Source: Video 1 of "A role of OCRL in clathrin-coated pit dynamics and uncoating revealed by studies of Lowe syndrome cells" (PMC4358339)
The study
The authors look for proteins that associate with OCRL, an inositol 5-phosphatase mutated in Lowe syndrome, and use human skin fibroblasts from a control subject and a patient to ask what OCRL does in clathrin-mediated endocytosis.

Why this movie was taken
Earlier work had seen SNX9 and OCRL separately at endocytic clathrin-coated pits; here both are filmed in one cell. It is a wild-type human skin fibroblast co-expressing GFP-SNX9 and mCherry-OCRL, imaged by time-lapse confocal microscopy. Clathrin itself is not labelled. Left panel: GFP-SNX9 (greyscale). Middle: Cherry-OCRL (greyscale). Right: merge, SNX9 green and OCRL red. A white arrow is drawn in the merge in the first frame; the caption does not explain it. The clock runs from 00:00 to 02:44, read as min:s; with 42 frames this gives about 4 s per frame (inferred). A scale bar is drawn but its length is not stated for the movie (the related still figure uses 2 µm).

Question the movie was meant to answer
Where do SNX9 and OCRL appear in the cell, and how do their signals relate to each other in space and time?

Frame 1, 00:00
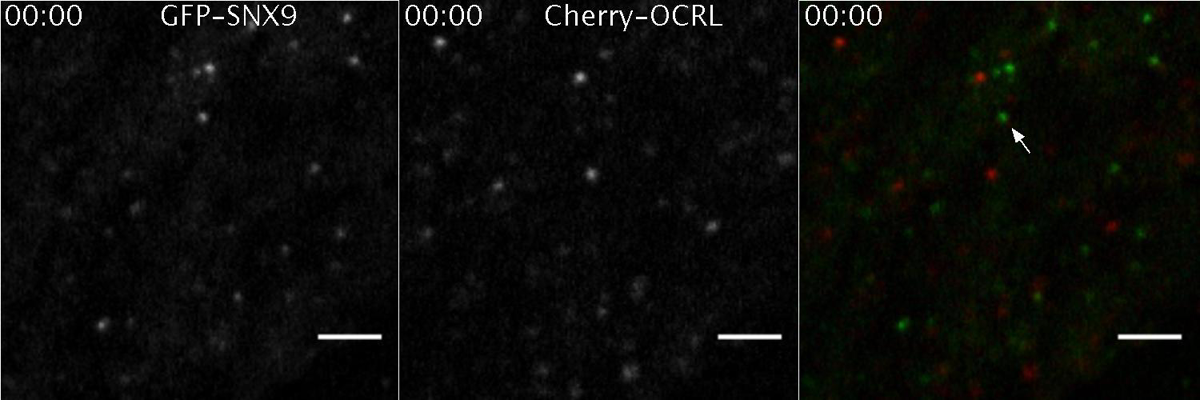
The fibroblast is handling many small endocytic events at once, and in this instant SNX9 and OCRL mostly occupy different structures. In clathrin-mediated endocytosis, PI(4,5)P2 in the plasma membrane helps recruit the adaptors and clathrin that build a pit, which dynamin then cuts free. From other work, SNX9 senses phosphoinositides and membrane curvature through its PX-BAR module, while its SH3 domain binds dynamin and the actin regulator N-WASP; it gathers mainly on late pits. OCRL removes the 5-phosphate from PI(4,5)P2, leaving PI4P, which should help a vesicle shed its coat and limit actin assembly. OCRL also binds clathrin, AP-2 and Rab5, so it can sit on late pits, new vesicles and early endosomes.

Here both proteins form scattered, roughly diffraction-limited puncta above a dim background, probably cytosolic protein. Most bright SNX9 puncta lack obvious OCRL, including the arrowed one, and the brightest OCRL puncta have little SNX9. This could mean that the two proteins occupy the same site at different stages, or that they mark different compartments, with some OCRL puncta being endosomes. Without a clathrin label, neither can be assigned firmly to pits. Following single sites, especially the arrowed one, will test whether OCRL joins SNX9 and in what order.

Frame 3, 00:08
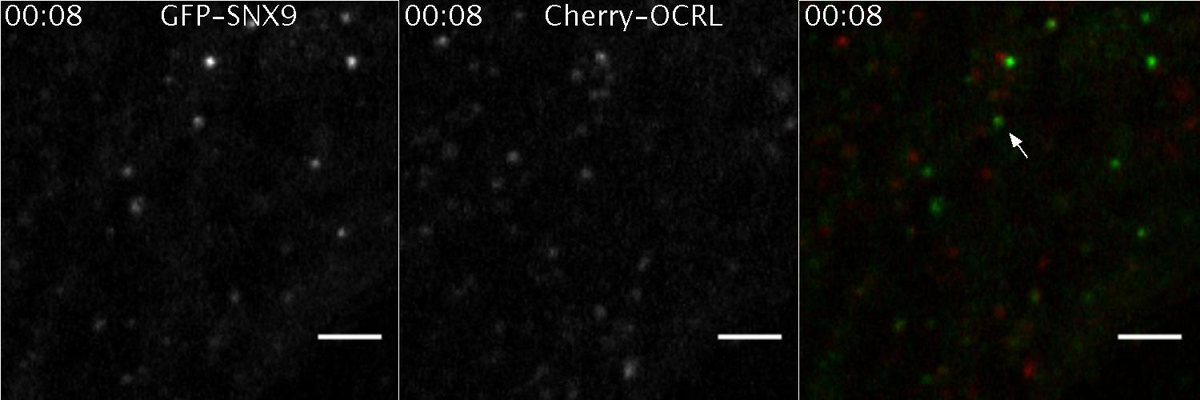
SNX9 is building up at some membrane sites and leaving others within seconds, and OCRL is just as changeable at its own sites. Several SNX9 puncta brighten almost in place, most clearly the one at the top of the central cluster, while a bright one near the lower left is already faint by 00:04. Growth without much travel fits recruitment from the cytosol onto fixed pits, probably as their necks narrow.

Several OCRL puncta that were bright at the start dim, one near that cluster mostly within 4 s. OCRL may be dissociating, or its carrier may be leaving the confocal plane, as a mobile endosome could.

The arrowed site keeps its SNX9, shifts slightly, and still has no distinct OCRL punctum, so the order there remains open. Beside the brightest SNX9 punctum, OCRL now sits close but offset. That could be a neighbouring structure, or one moving site if the channels were taken in turn, so it is not yet evidence of recruitment to the same site.

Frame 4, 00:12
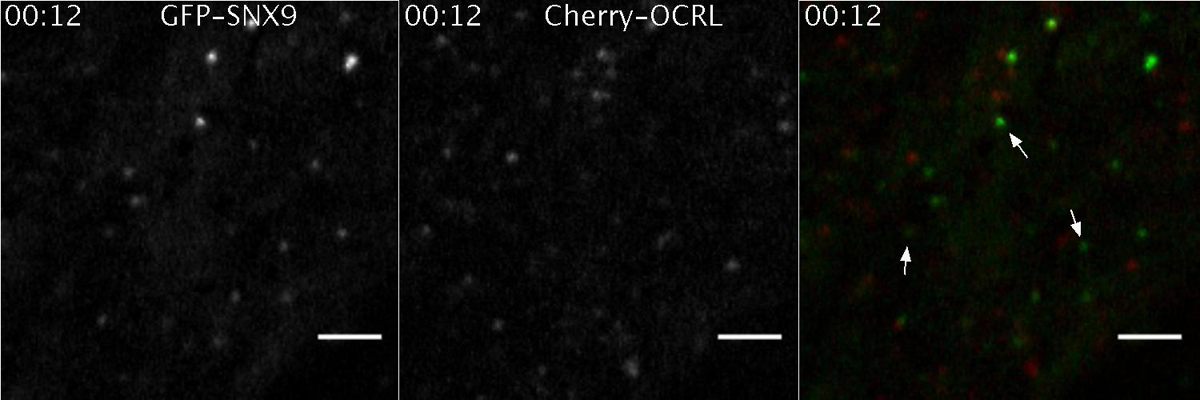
SNX9 keeps gathering at the first arrowed site, which becomes brighter and more compact without moving far, and still has no distinct OCRL. SNX9 has now persisted there for 12 s, so if OCRL joins this site, SNX9 will have come first. The growth fits continued SNX9 binding to a pit membrane, probably as it curves and narrows.

Two more sites are now marked, both with weak SNX9. The right one flickers: SNX9 was visible there at 00:00, sank towards background by 00:08 and is back at 00:12, perhaps from a few molecules binding and leaving before recruitment commits. The left one stays faint and barely rises above background. An OCRL patch lies beside the right site but does not overlap it, so it may be a passing carrier.

Elsewhere, the OCRL punctum below the first site is almost gone, while another is now clear near the right edge. SNX9 also strengthens and elongates at the upper right, perhaps two unresolved neighbouring pits. This asynchrony suggests that each site runs its own recruitment cycle.

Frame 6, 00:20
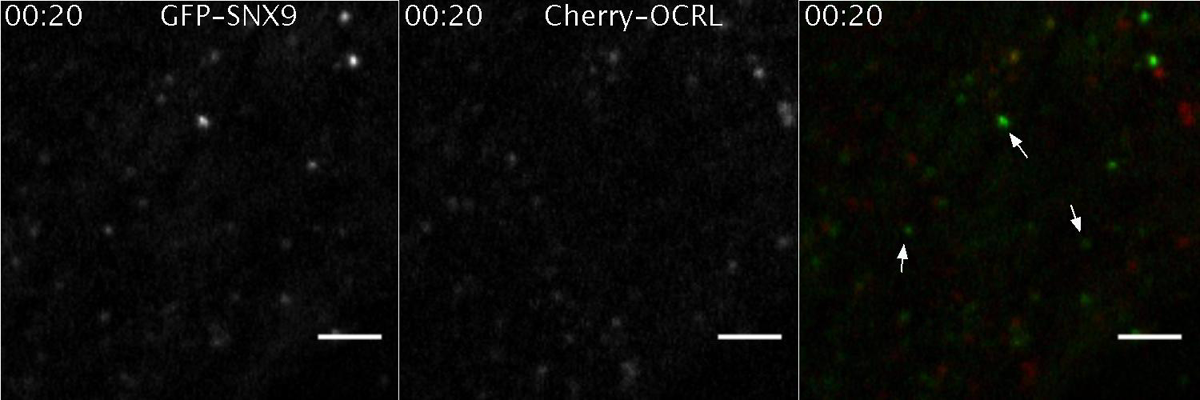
At the top of the central cluster, SNX9 is leaving a site just as OCRL comes into register with it. SNX9 falls in two steps to a faint spot by 00:20, while weak OCRL, offset at 00:12, now overlaps it. This is the first good candidate for a SNX9-to-OCRL sequence, as expected if OCRL acts around scission and uncoating. But OCRL brightens only modestly, so a neighbouring carrier drifting underneath would look similar.

The first arrowed site stays SNX9-rich, now for 20 s, without distinct OCRL. SNX9 becomes clear at the left arrowed site by 00:16 and persists, consistent with new recruitment. The right site brightens slightly at 00:16 but weakens by 00:20, so SNX9 is still not held there.

At the upper right, SNX9 becomes compact. A bright OCRL punctum appears beside it, with only faint OCRL on the SNX9 site itself. The bright neighbour may have moved in from the right edge, as a mobile endosome could, though 4 s sampling cannot confirm that track.

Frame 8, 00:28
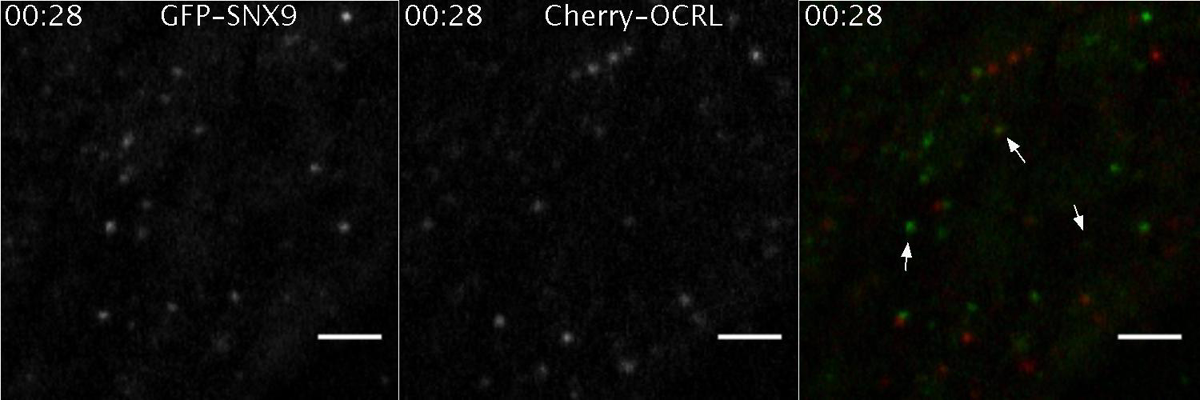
SNX9 has left two long-lived sites within about 4 s each, and both now carry OCRL. At the first arrowed site SNX9 stays bright through 00:24, then collapses by 00:28, when a weak OCRL signal overlaps the remnant. At the upper right SNX9 dims, then disappears, and a much brighter OCRL punctum occupies almost the same spot. OCRL therefore peaks after SNX9 at these sites, as expected if it removes PI(4,5)P2 around scission and uncoating. Scission itself is not visible.

The source of the OCRL at the upper right is uncertain. Faint OCRL already lay under SNX9 at 00:24, so more could have been recruited there; but the bright neighbouring punctum is gone at 00:28, so it could instead have moved onto the spot.

The site at the top of the central cluster loses its remaining SNX9 while OCRL persists, supporting the same order. The row of OCRL puncta there, however, may include passing endosomes.

SNX9 strengthens at the left arrowed site. At the right one it recovers at 00:24 and sinks back nearly to background at 00:28 without OCRL, so recruitment there is still unsteady.

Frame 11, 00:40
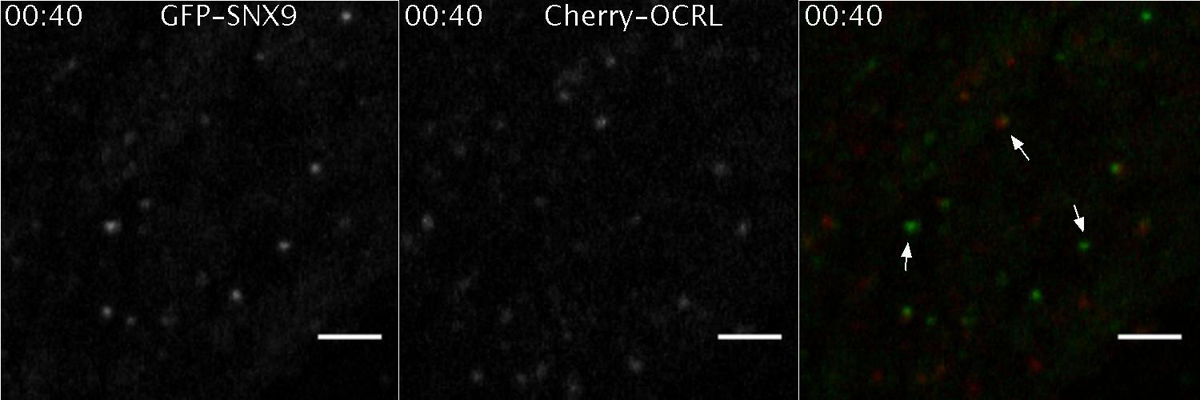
At the first arrowed site, OCRL builds up after SNX9 has passed its peak, which strengthens the proposed handover. Both signals are weak and slightly offset at 00:32, then OCRL rises through 00:36 to become dominant at 00:40, while residual SNX9 lingers. The proteins therefore overlap in time rather than simply swapping. Continued OCRL recruitment would fit PI(4,5)P2 removal around scission and uncoating.

A site near the right edge follows the same order: SNX9 fades over about 12 s as OCRL appears beneath it from 00:32. The OCRL left at the upper right fades away by 00:40, suggesting a brief stay there, or a carrier leaving focus.

At the left arrowed site, SNX9 surges at 00:32–00:36 and then falls, still without clear OCRL. SNX9 reappears at the right arrowed site, so its disappearance at 00:28 was a dip, not a completed event. At the lower left, OCRL dims while SNX9 persists, so not every close pair fits the handover.

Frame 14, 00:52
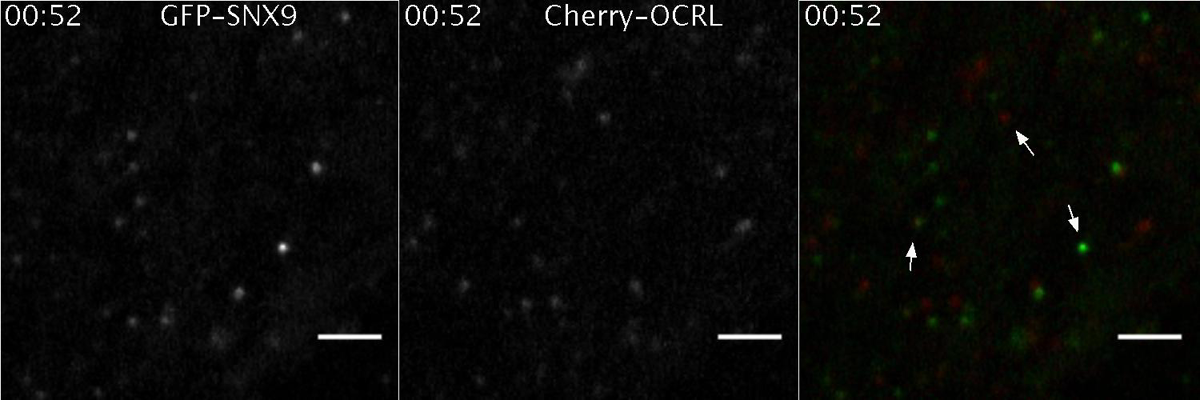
SNX9 now begins to hand over to OCRL at the left arrowed site, repeating the order seen at the first one. SNX9 stays strong there through 00:44 and drops at 00:48, just as a distinct OCRL punctum overlaps it; at 00:52 both proteins are weak and in register. At the first arrowed site OCRL has stayed for about 24 s and remains clear after SNX9 has gone, so OCRL binding outlasts SNX9 there, perhaps while PI(4,5)P2 is still being removed from a new vesicle.

The right arrowed site instead gains SNX9, sharply at 00:52, still without clear OCRL. If it follows the others, OCRL should come next. Below it, OCRL newly appears slightly offset from a persistent SNX9 punctum, which could be early recruitment or a passing carrier.

Above the right arrowed site, SNX9 stays bright with weak OCRL close by from 00:40, so proximity to OCRL does not always mean prompt SNX9 loss.

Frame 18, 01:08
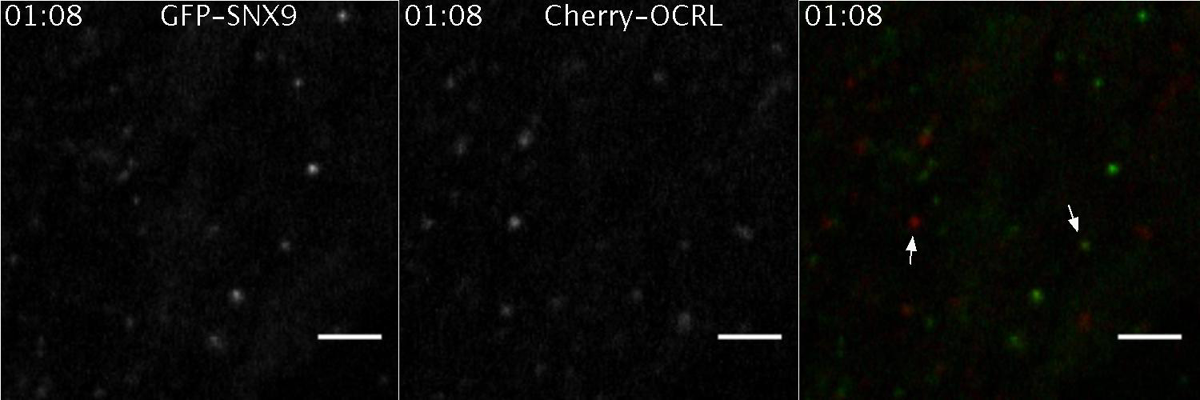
OCRL builds up at the left arrowed site after SNX9 has gone, while SNX9 and OCRL begin the same handover at the right one. On the left, OCRL is still weak at 00:56, roughly doubles by 01:00 and is strong through 01:08, with SNX9 at background. OCRL is therefore still accumulating once SNX9 has left, perhaps on a newly formed vesicle losing PI(4,5)P2, although an OCRL-positive carrier arriving at the spot is possible.

On the right, SNX9 declines steadily from its 00:52 peak, and weak OCRL overlaps the remnant from 01:04, clearer by 01:08. An unmarked site in the left-central group also gains SNX9 at 00:56, carries both proteins at 01:00–01:04, then becomes mostly OCRL.

The first arrowed site keeps only a trace of OCRL at 00:56 and has lost it by 01:00. Below the right arrow, the offset OCRL has gone, but faint OCRL lies under the persistent SNX9 through this interval, so a low level of OCRL does not require prompt SNX9 loss.

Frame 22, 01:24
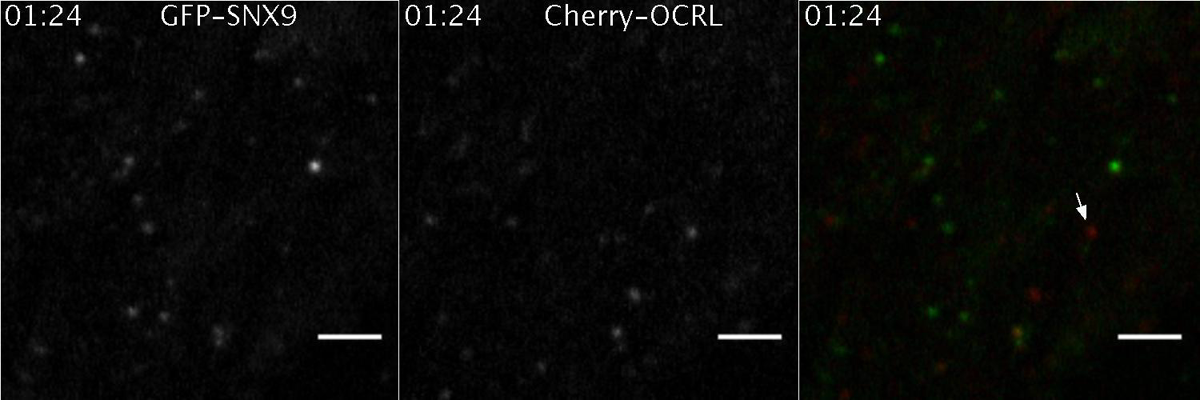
SNX9 hands over to OCRL at two more sites, most clearly at the persistent SNX9 punctum below the right arrowed site. OCRL is weak there at 01:12, both proteins are strong together at 01:16, and by 01:20 SNX9 is gone while OCRL is brightest. Low OCRL thus preceded a rapid surge that coincided with SNX9 loss.

At the right arrowed site, the two signals are balanced at 01:12 and OCRL dominates from 01:16. OCRL dips at 01:20, then lies about one punctum width away by 01:24 and is brighter, while neighbouring sites hold still. This is how a newly freed vesicle would begin to move, though a passing carrier could also have replaced it.

OCRL fades at the left arrowed site over 01:16–01:24, leaving a trace, as expected if its PI(4,5)P2 removal and uncoating were nearly finished.

Near the bottom, OCRL rises beside and partly over lingering SNX9 puncta, a possible but less clean handover. The brightest SNX9 site still lacks clear OCRL, and other SNX9 puncta appear independently, so cycles remain unsynchronised.

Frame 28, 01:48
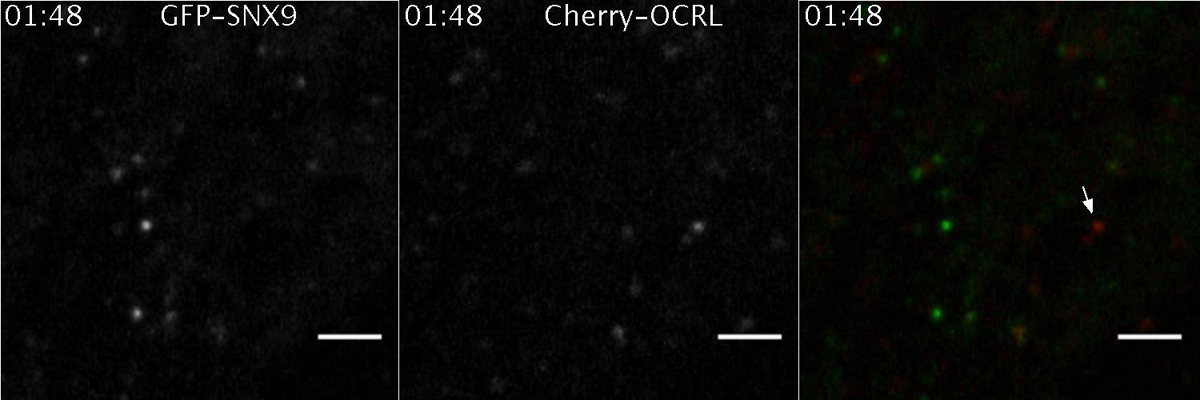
The brightest SNX9 site finally loses its SNX9, but without a convincing OCRL phase. SNX9 grows and elongates there to a peak around 01:32–01:36, then collapses between 01:40 and 01:44. The elongation may mean two unresolved pits or a SNX9-coated neck. OCRL over the remnant is barely above background, no stronger than a brief flicker there at 01:20, and weaker than the OCRL seen beside this site earlier. OCRL therefore does not simply follow how much SNX9 had gathered.

In the left-central group, OCRL rises by 01:28 as SNX9 fades, another handover, and dims by 01:44. A neighbour there loses SNX9 from 01:44 with no clear OCRL.

OCRL also comes and goes on its own schedule. Below the right arrowed site it fades over 01:40–01:48, roughly 30 s after arriving. At the arrowed site it keeps building to 01:36, to about three times its level at the handover, then holds, while faint SNX9 flickers at the old spot around 01:28–01:32. This fits an OCRL-bearing vesicle or endosome that has moved off the pit.

The bottom site remains ambiguous: OCRL dominates at 01:36, but both proteins then linger. Two other left-central and lower-left sites accumulate SNX9 without clear OCRL, probably earlier in their cycles.

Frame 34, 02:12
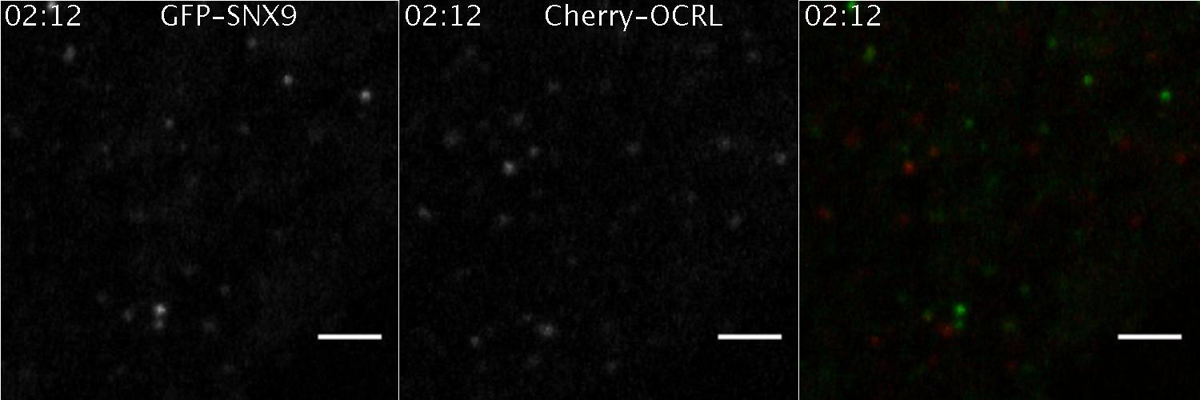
OCRL takes over from SNX9 at two neighbouring sites in the left-central group. SNX9 is still distinct at both at 01:52 but has mostly gone by 01:56–02:00. OCRL appears first over the fading SNX9, then keeps rising at the left one to 02:12, so it can go on accumulating after SNX9 leaves, as if PI(4,5)P2 removal continued on a new vesicle.

The brightest left-central SNX9 site behaves differently. SNX9 declines there, flares once at 02:04, then collapses within 4 s, with no clear OCRL by 02:12. OCRL may come late, be too weak to detect, or be absent because the pit aborted.

OCRL fades at the arrowed site over 01:52–02:04, ending a stay of nearly a minute. The whole field shifts together over 02:00–02:12, so the cell or stage moved then; the arrowed OCRL's earlier displacement came before this and exceeded that of its neighbours.

At the lower left, SNX9 declines at one site, leaving a weak mixed signal, while its neighbour keeps bright SNX9 with OCRL still offset. Near the right edge, SNX9 accumulates alone to 02:08, consistent with an earlier stage.

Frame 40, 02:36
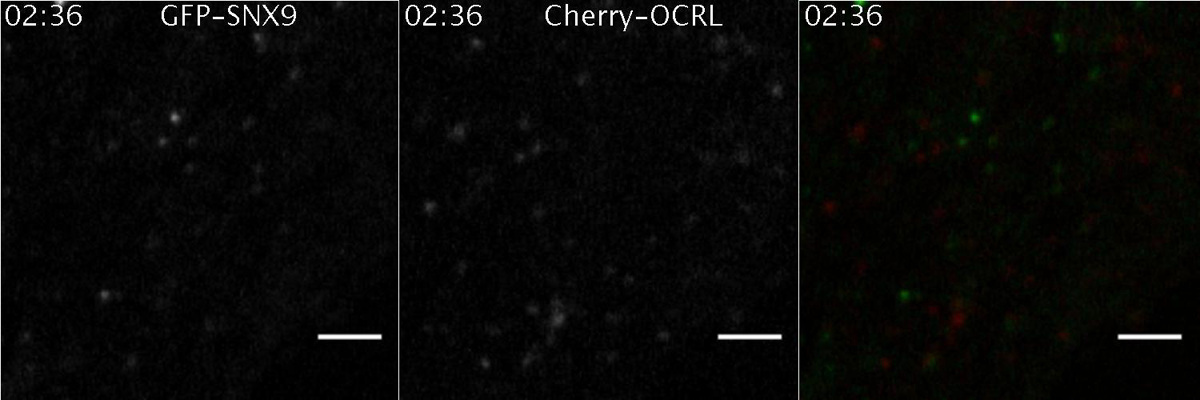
OCRL now arrives late at the bright left-central site that lost SNX9 after 02:04. SNX9 is near background there by 02:16, when OCRL first shows on the same spot; OCRL strengthens over 02:20–02:28 and is fading by 02:36. The order is the usual one, but with a gap of about 10 s and little overlap, so OCRL recruitment need not be tied to the moment SNX9 leaves.

At the nearby left-central site where OCRL had been rising, it holds to 02:24, halves by 02:28 and is weak by 02:36, a stay of about 40 s, consistent with transient PI(4,5)P2 removal and uncoating. Above these, SNX9 builds at an existing site to about 02:32, and weaker SNX9 puncta appear just below it. None carries clear OCRL, as expected for earlier stages; a lower-left site also gains SNX9 alone.

The bright lower-left SNX9 site holds until 02:20, then declines and is gone by 02:36. OCRL strengthens next to it but stays offset, so this is not a clean handover. Near the right edge, SNX9 drops sharply at 02:16 as faint OCRL appears on the spot; OCRL stays close by and becomes bright at 02:32. This is a likely handover with slow OCRL build-up, although a second carrier could supply the later rise.

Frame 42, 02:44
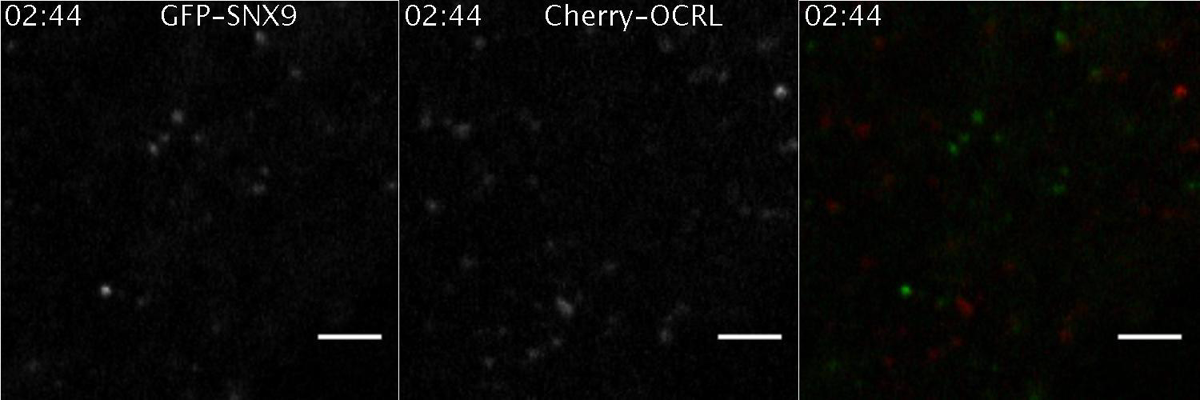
SNX9 and OCRL sites are still cycling out of step across the membrane as the movie ends. Near the top, weak OCRL lies against and partly overlaps an SNX9 punctum that is still present. At its neighbour, SNX9 brightens at 02:40, then dims as faint OCRL reaches the spot at 02:44. Both could be starting handovers, but there are no later frames to confirm it.

The lower-left site gains SNX9 without OCRL, peaking at 02:40. In the left-central group, the uppermost SNX9 site weakens by 02:40 with no clear OCRL, while SNX9 flares at one neighbour at 02:40 and is strongest just beside it at 02:44, probably at earlier stages.

Near the right edge, OCRL brightens sharply at 02:40 and stays compact on the spot that SNX9 left around 02:16. It may be a vesicle well past scission that is still gaining OCRL, or an endosome that has arrived or formed there.

Over the whole movie, the clearest sites gather SNX9 first, overlap briefly, then retain OCRL. This fits SNX9 helping shape pits before OCRL removes PI(4,5)P2 around or after scission. Without labelled clathrin or lipid, that remains an inference, and co-appearance does not show binding.

